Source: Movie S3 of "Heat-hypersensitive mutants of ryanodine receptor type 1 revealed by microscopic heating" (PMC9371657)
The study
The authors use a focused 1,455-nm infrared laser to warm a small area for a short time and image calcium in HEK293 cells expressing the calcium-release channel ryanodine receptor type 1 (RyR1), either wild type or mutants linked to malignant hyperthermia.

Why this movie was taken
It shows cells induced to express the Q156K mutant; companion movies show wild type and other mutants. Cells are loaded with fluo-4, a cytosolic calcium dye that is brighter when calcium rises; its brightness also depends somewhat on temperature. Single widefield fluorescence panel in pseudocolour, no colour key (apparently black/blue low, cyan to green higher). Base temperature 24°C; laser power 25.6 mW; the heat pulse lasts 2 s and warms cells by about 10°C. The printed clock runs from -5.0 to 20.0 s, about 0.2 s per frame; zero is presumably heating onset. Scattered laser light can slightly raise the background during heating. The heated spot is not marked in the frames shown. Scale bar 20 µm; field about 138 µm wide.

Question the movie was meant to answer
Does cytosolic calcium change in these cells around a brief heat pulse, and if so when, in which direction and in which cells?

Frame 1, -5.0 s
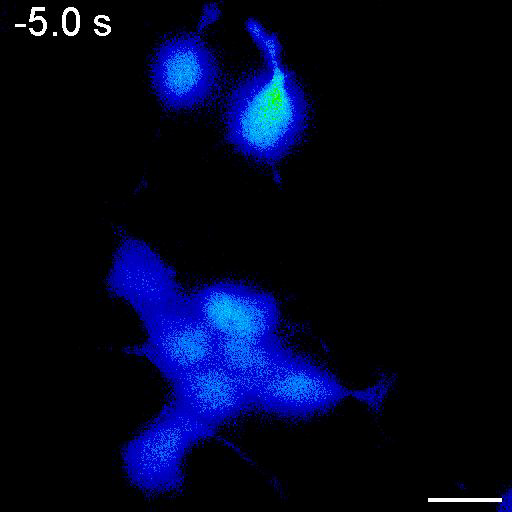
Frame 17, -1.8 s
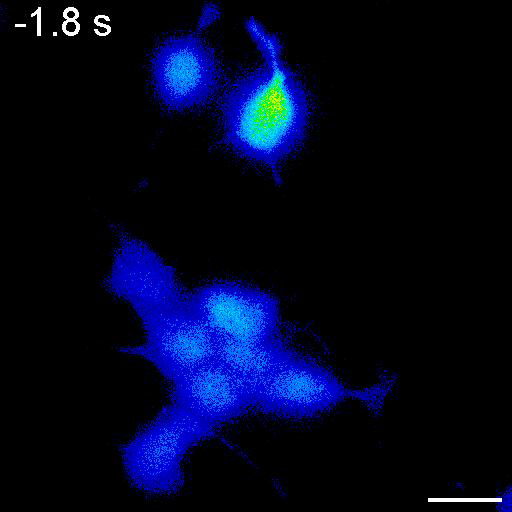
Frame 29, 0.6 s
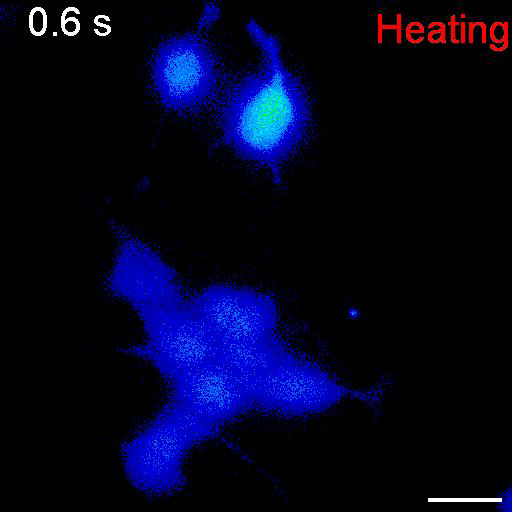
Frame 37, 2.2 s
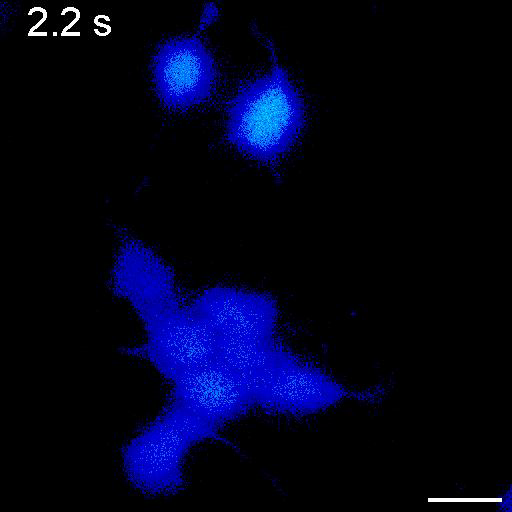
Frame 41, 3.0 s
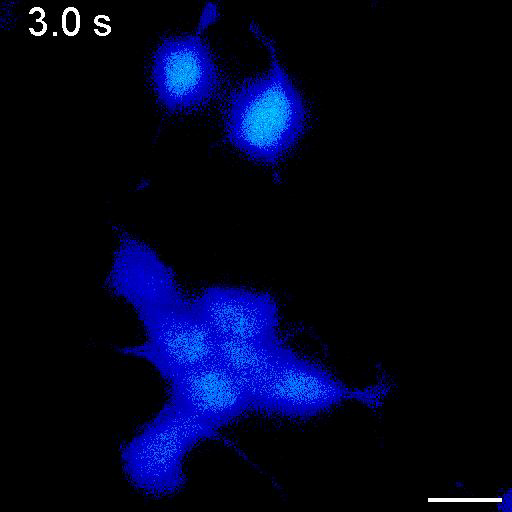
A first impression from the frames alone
A 2-s heat pulse may switch two high-calcium cells into a low state that outlasts the heat (hysteresis). Seen: the upper cell holds a steady, high fluo-4 signal for the whole 5-s baseline, and the tapered cell has almost levelled off. Both collapse during heating. Unlike the other seven cells, neither recovers on cooling. The upper cell stays low until about 9.6-9.8 s and the tapered body until about 8.6-9 s, then each climbs to a new plateau. Inference: if warming only sped up the pumps while release continued, cooling should have restored the earlier level. The lasting low state suggests that the release or entry holding calcium high was itself shut off. Pumping may have pulled cytosolic calcium below the level needed to sustain calcium-induced release. RyR1 closing with heat, or a release event ending by chance, would look similar. The steady upper cell makes a chance ending less likely.

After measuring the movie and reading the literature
Brief warming cuts short ongoing calcium rises
In 2 of 9 cells a two-second warm pulse dropped an elevated calcium signal that then stayed low for 6-8 seconds after cooling, an effect the source paper already reports and plots for such cells and attributes to a heat-boosted calcium pump.

The cause of this effect was not tested in the movie: these cells have no unheated record, no pump or channel block and no store signal. What follows separates what is seen from what is inferred.

Seen: HEK293 cells making Q156K RyR1 sometimes carry a spontaneous calcium rise. In 2 of 9 regions, a two-second warm pulse collapsed that rise and it did not return on cooling. The upper cell went from about 3.3 colour levels to 1.8 within a second, sat near 2.2 until about 9.4 s, then climbed to 4.3. The tapered cell went from 5.7 to 3.5, stayed at 3.7-3.9 until about 8.6 s, then reached 4.7. The other seven re-crossed baseline by 2.6-4.8 s. Drift and repeated frames do not explain it.

Two details of the first report fail. The tapered cell was on a rising transient, and the upper cell returned above its starting level. High calcium is also not sufficient: an equally bright Q156K cell recovered, as did 7 of 7 brighter Y523S regions, while 1 of 19 wild-type regions latched, so the mutation is not required.

Quenching reverses with cooling and cannot make a low state lasting seconds. Chance is unlikely for three onset-locked breaks but not negligible: one Q156K trace in SI Fig. S7 falls by half in 2-3 s before any heat, and a wild-type oscillator there keeps roughly its period through the pulse. The best account is that heat, probably through faster pumping, cut short a release event and a new one followed. That release itself was switched off is inference. Two-state hysteresis is weaker still: the low state ended by itself and overshot, and a cell that never latched rose at the same time.

The source paper already makes the main point. It says bright, spontaneously oscillating Q156K cells fell sharply and 'did not return', uses this against quenching, and credits heat-activated SERCA. Fig. 2C plots a trace like the tapered cell. SI Fig. S7 plots a Q156K and a wild-type cell that fall during a 5 deg C pulse, remain low briefly and rise again. What is left is a per-cell description of a longer low state and a question worth testing: whether release stopped or uptake merely persisted. Inhibiting SERCA or RyR1 in cells caught mid-rise, with an ER indicator, would decide. I rate this as real, mostly reported, and of low novelty.

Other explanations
Figures below overlap in part and need not sum to one.
1. Event ended by chance near the pulse: 0.12 for all three cells. For: spontaneous falls over 2-3 s exist, S1 region 6 drifts down 3.71 to 2.73 before heat, and the SI Fig. S7 wild-type oscillator keeps a similar period. Against: three breaks at heat onset; the upper cell and wild-type cell were flat or drifting slowly (-0.015 and -0.07 level/s).
2. Faster pumping with release unchanged: 0.1. Predicts prompt recovery, as in 7 of 7 Y523S regions; fails here unless uptake outlasts the heat.
3. RyR1 closed directly by heat: 0.07. Untested; R164C cells and the paper's heat-induced release point the other way.
4. Two stable calcium states (hysteresis): 0.12. The low state ended unaided and overshot, and the lower-left cell, which never latched, also rose at 8-10 s. An oscillator or recooling burst fits as well.
5. Quenching or laser scatter for the lasting part: below 0.05.
6. Focus or movement: below 0.02.

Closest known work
PMC9371657 (source; opened): nearest. Same cells, same fall, same failure to return, SERCA explanation, similar traces in Fig. 2 and SI Fig. S7. Left as new: only the description of the 6-8 s flat low state per cell and the untested idea that release was shut off.
PMC4482644 (opened): HEK293 RyR1 mutants; oscillations in WT and R615C with caffeine, none without; no heat pulse.
PMC11609584 (opened by keyword): review of heating in live imaging; no suppression of ongoing release in passages returned.
The group's HeLa and WI-38 papers (cited as refs 21 and 11) were not found by search and not opened.

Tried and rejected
Display steps: whole-population shifts in the two cells, but the NW ratio is unreliable. Drift and repeated frames rejected. Quenching rejected for the lasting part. Q156K-only effect rejected by 1 of 19 wild-type regions. 'Every bright cell latches' rejected: 0 of 7 Y523S and the isolated Q156K cell. My earlier claims that unheated cells show no fast falls, and that the re-rise and wild-type case are absent from the paper, were withdrawn after SI Fig. S7. Label-overlapped S1 regions were discarded. Nine literature searches found no independent report.

